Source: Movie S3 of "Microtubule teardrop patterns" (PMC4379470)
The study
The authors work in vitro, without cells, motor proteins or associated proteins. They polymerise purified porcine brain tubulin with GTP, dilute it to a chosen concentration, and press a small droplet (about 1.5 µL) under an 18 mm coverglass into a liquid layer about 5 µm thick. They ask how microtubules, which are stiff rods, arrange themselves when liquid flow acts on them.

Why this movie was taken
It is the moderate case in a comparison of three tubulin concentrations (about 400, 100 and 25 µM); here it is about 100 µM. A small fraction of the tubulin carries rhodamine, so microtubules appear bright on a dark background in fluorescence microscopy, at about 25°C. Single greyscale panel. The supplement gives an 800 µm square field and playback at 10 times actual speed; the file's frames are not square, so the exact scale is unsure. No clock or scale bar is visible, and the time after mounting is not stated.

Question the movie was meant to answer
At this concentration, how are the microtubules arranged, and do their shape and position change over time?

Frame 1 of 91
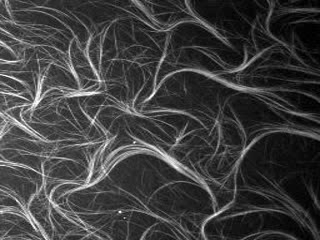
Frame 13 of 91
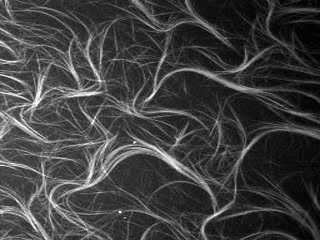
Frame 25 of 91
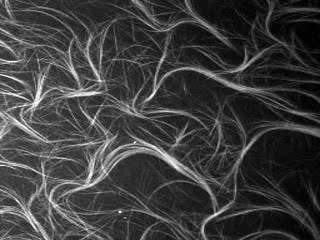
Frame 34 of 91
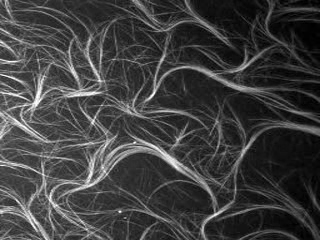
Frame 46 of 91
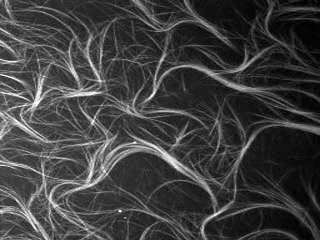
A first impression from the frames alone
The arch gains contour length between feet that barely move, so filament length must be supplied from somewhere. The frames show the arch becoming taller and its left leg steeper while its foot and right tail stay nearly in place. The earlier measurement gave about 9% extra contour length. From established knowledge, microtubules cannot stretch by that much. Inference: filaments slide past one another inside the bundle, are reeled in through a foot or the right-hand fork, or add length by growing. Extension of a motor-free, crosslinker-free bundle by passive sliding would be a useful mechanical result, and growth-driven extension would mean the bundle loads itself.

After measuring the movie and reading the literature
One microtubule bundle lengthens as it bulges
In a sample without motor proteins, one bundle of microtubules held at two places became about 7% longer as it bulged sideways, most likely because its many short filaments and neighbouring strands were rearranged, although no single filament could be seen sliding.

The observation holds for one bundle. In the moderate-concentration movie the upper-right arch bulges up by about 6.4 pixels while its traced ends stay within half a pixel. Its contour between them lengthens by 6.8%, or 9.2% if the frame is rescaled to a square field. A second tracker gives 7.1%, and three static bundles in the same field give 0.1 to 0.6%. This is the only S3 arch I could trace; a second failed and a third leaves the frame.

Two limits come first. Sliding of filaments could not be tested, because no filament is resolved. And the brightness test went against sliding alone: light per length should fall as the arch is drawn out, but the leg is unchanged and the crown brightens. Part of that may be light from the neighbouring vertical bundle, which also brightens.

The first reader was right that length must be supplied, since microtubules cannot stretch this far (established knowledge). But the arch is not one filament: the paper draws bundles as staggered short microtubules (Fig. 1A), so a longer bundle is no paradox.

Where does the length come from? Right-flank texture keeps its distance from the right end, and part of the left shoulder keeps its distance from the foot; between them, at the crown, texture decorrelates. The test detects a slide when at least half the light moves. This speaks against wholesale reeling from the right. It is weaker on the left, where texture near the junction shifts 0.75 to 2 pixels, and crossing strands could hold the flank texture still. A faint strand meets the crown late in the movie, so I infer capture of material. Growth would also keep brightness, but dilution and cooling disfavour it.

In Movie S2 one U-shaped bundle with held ends lengthens by 74%, and its tip narrows from 11.8 to 4.0 pixels and loses two thirds of its light, after an unsteady start. That fits drawing-out, though peeling or breaking strands would also thin it. A settled teardrop beside it measures -3.8%, which shows an error of a few per cent on thick bundles. Two S1 bundles lengthen, but with moving ends.

The source paper describes pinning, plastic bending, accumulation and breaking, and Fig. 2C draws a bundle growing longer. It does not measure length or light per length. Telescoping extension with thinning is known for motor-driven bundles (PMC11268426). What remains is a modest measured case without motors. The cause and the mechanism are inferred.

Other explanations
(1) Reeling in from the right tail or fork, about 0.12. For: tail strands shift up about 3 px; brightness conserved. Against: flank texture stationary, though crossing strands could lock it. (2) Feeding from the left foot, about 0.08. For: 0.75-2.0 px shift at arc 22-38. Against: texture at arc 30-46 still, foot position fixed. (3) Tracing artefact or change of strand, about 0.08. For: the arch meets the vertical bundle late, and the tracker gave -3.8% on a settled S2 teardrop, so thick bundles carry an error of a few per cent. Against: two trackers agree and three S3 static bundles stay under 1%. (4) Growth, about 0.06. Against: fourfold dilution and 25°C after polymerising at 37°C (the effect is established knowledge). Conserved brightness cannot exclude it. (5) Slack hidden in depth, about 0.06. Against: flattening should dim the projection. (6) Elastic stretch: about 0.

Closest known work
Nearest: PMC4379470 (source, opened): same flow-driven bulging of pinned bundles, with plastic bending, accumulation and breaking; it does not measure length. PMC11268426 (passages opened): bundles extend by telescoping motion with lateral thinning, but driven by kinesin-14, with PEG and stabilised filaments. PMC8264947 (passages opened): motor-free depletion bundles; no flow-driven lengthening in the passages read. PMC13308056 (passages opened): viscous resistance to motor-driven sliding; cites Ward et al., 'Solid friction between soft filaments' (PMC4439330), not available to open. Left as new: only the measured length gain at fixed ends without motors and the brightness comparison. Nine searches found no such measurement, but they cover only titles and abstracts of open papers and did not return older papers on tubulin bundling and buckling.

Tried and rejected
Least-cost path tracing jumped to the neighbouring bundle in the last frames. The first, short-lag texture test failed its synthetic control (recovered 0-6.5 of 9 px) and is not used; the long-lag version passed for majority sliding only. The trace of the large lower-left S3 arch missed the bundle and is discarded, so it counts neither way. Mid-bundle brightness of the S2 U rose (427 to 575), which goes against thinning, but the bundle is wider than the window there; the tip profile is used. Mid-bundle brightness in S1 was erratic (408 to 470 with a dip to 240; 509 to 428) and is not used. Drift and global brightness change do not explain the gain.

